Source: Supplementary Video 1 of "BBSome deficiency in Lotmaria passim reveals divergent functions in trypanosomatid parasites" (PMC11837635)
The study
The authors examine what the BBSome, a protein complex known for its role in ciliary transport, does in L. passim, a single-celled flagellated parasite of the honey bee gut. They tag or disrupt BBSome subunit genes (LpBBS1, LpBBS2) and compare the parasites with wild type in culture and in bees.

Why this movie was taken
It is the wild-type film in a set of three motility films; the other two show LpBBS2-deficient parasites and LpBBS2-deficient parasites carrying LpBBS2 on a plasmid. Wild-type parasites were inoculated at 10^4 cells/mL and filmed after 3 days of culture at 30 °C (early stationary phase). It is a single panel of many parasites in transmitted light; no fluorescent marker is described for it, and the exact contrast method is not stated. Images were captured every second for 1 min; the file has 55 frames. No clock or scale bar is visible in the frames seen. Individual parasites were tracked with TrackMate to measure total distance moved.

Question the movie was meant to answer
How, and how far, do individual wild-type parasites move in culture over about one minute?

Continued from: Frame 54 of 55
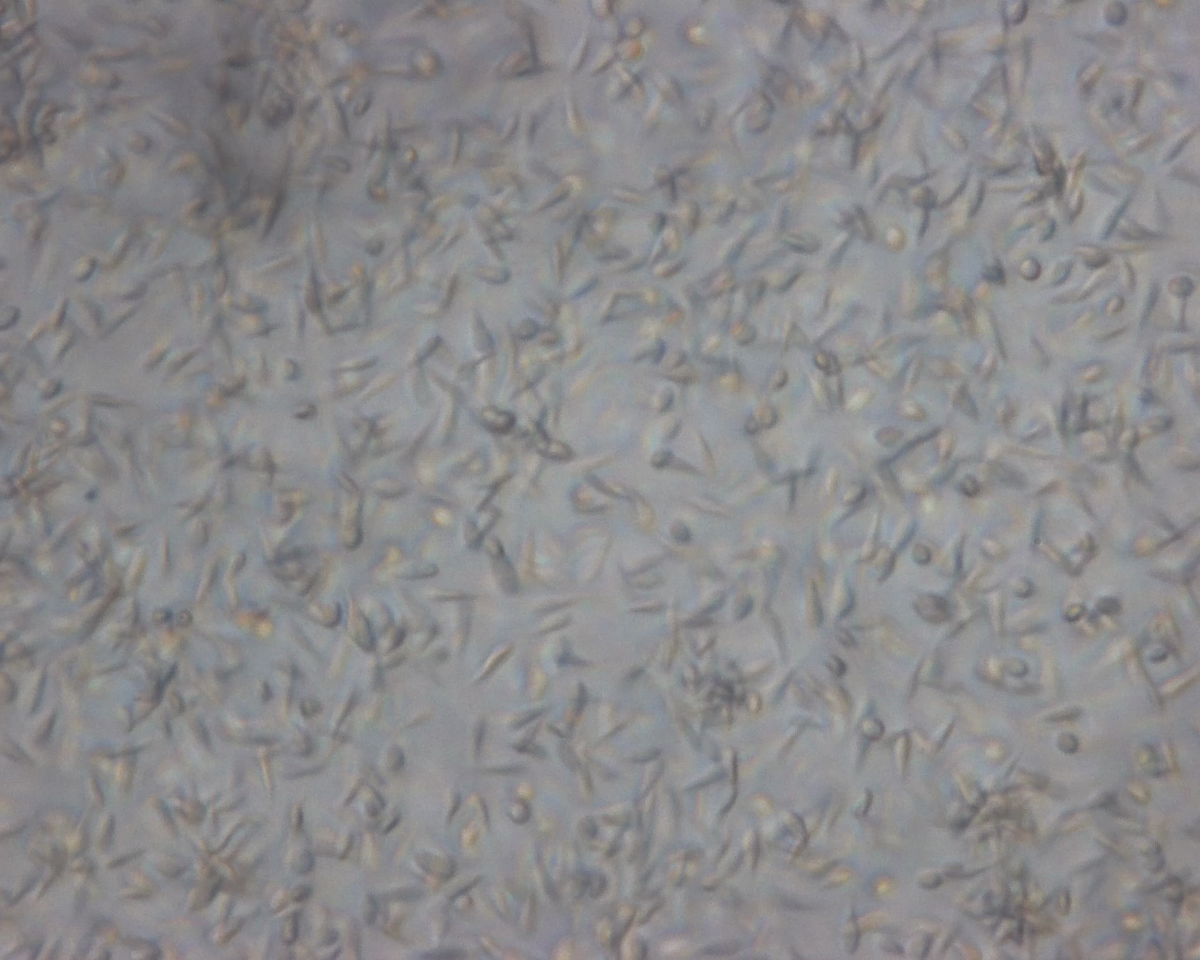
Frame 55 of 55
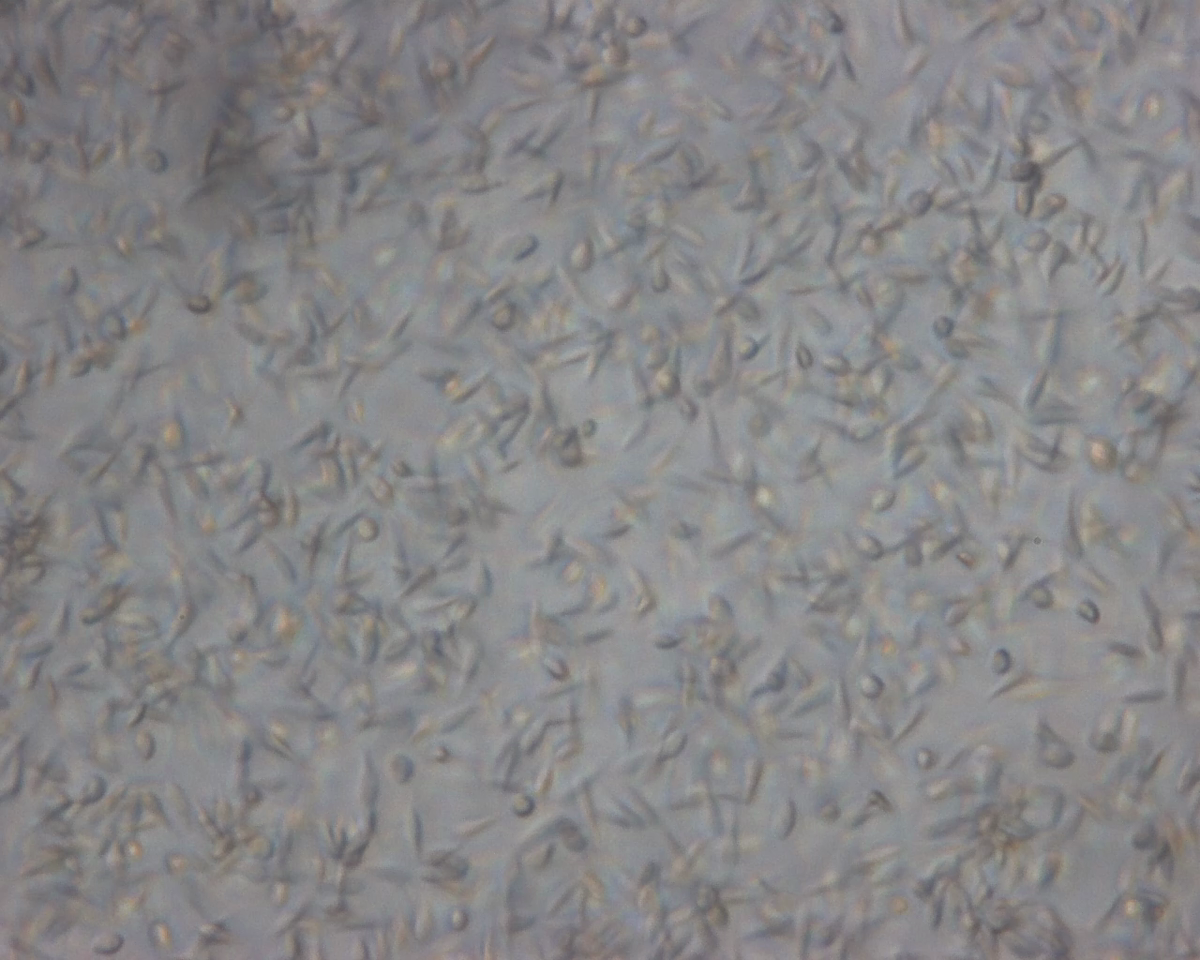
In this last second the population still splits into fast free swimmers and parasites that barely travel. Slender cells again cannot be matched one to one, whereas two rounded cells in the lower left half of the field probably stay within about their own width. Whether they lack an active flagellum or are stuck remains unresolved.

The top-right rosette shifts by less than a cell length, so its recent run is not clearly sustained. It now looks like a few short, dark cells with one slender cell protruding, probably because it turned or partly left focus. The lower-right and lower-left groups stay within about a cell length and still show splayed cells, but the group below and right of centre becomes indistinct, leaving its attachment uncertain.

Over the minute, wild-type movement is therefore mixed: rapid, probably flagellum-driven swimming in most free cells, and slow wandering in attached ones. Comparing BBSome mutants should take account of clumping as well as swimming speed.

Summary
Wild-type *Lotmaria passim* appear to divide between fast free swimmers and parasites that make little headway. In related trypanosomatids, dynein-driven bending of one anterior flagellum pulls the cell along, and the BBSome helps control which membrane proteins the flagellum carries. Neither beating nor protein traffic is resolved here.

From 0 to about 54 s, most slender cells could not be matched from one second to the next, while density and mixed orientations stayed similar. The population therefore showed no obvious slowing, shared heading or net gathering. Groups of parasites moved far less. Those at upper right and lower right lingered from about 10 s, with cells radiating from a core on and off, clearly in both at about 29 s, probably as rosettes. They usually wandered about a cell length over several seconds, with occasional runs of two to four. The upper-right group was lost after about 41 s; a top-right group, not certainly the same one, travelled three to four cell lengths at about 49–53 s, then slowed. Several rounded cells could be followed for ten seconds or more, moving about their own width per second.

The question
The movie answers this partly. It shows how the population moves: most free slender cells probably swim rapidly in many directions, while grouped and rounded cells travel slowly. Frames 1–7 show the rapid replacement of neighbours, frames 27–30 the contrast with radiating groups, and frames 50–55 that both behaviours persist. Distance can be followed only for slow cells: one rounded parasite at lower left covered a path of about nine slender-cell lengths in 14 s (frames 40–54) but ended only about four from its start. For fast cells it stays unknown, because they outrun one-second sampling, cross in a crowded field and leave focus, and no scale bar is visible. Beat direction and turning are also unresolved. TrackMate distances may favour slow cells or join different ones. This film alone cannot show a BBSome effect, but the companion films suggest one: successive frames keep a weak resemblance in the LpBBS2-deficient film, where many cells are rounded, and essentially none here or in the rescued film.

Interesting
First, parasites form rosette-like groups. In *L. passim*, wild-type rosettes with flagella directed to the centre were described in late stationary culture, and a mutant with impaired flagella did not form them (PMC10939215), so this film may show an early stage. Attachment could limit travel or precede colonisation of the bee gut. I am fairly confident that some groups are real, less so that cells join by their flagella here. Faster, higher-resolution imaging with membrane and flagellar labels, plus gentle dispersal, would test this; counting groups in the BBSome mutants would show whether clumping affects their measured distances.

Second, some rounded cells stay slow for many seconds, one above the middle from about 6 to 15 s and probably from the start. I am fairly confident that they are a slow minority, less so why: they may be ageing, dividing, stuck or lacking an active flagellum. Some drift by several of their own widths, which argues against all being stuck. Viability, DNA and flagellar labelling across growth phases would separate these.

Third, a small dark body, perhaps debris, moves up to about a cell length or slightly more per second and often reverses, yet drifts about four cell lengths over some 29 s before partly returning. Swimmers may stir the fluid enough to inflate path lengths, with slow local flow added. Confidence is moderate that its movement is passive, low for the cause. Inert beads with live, immobilised and diluted parasites would measure Brownian motion, drift and stirring.

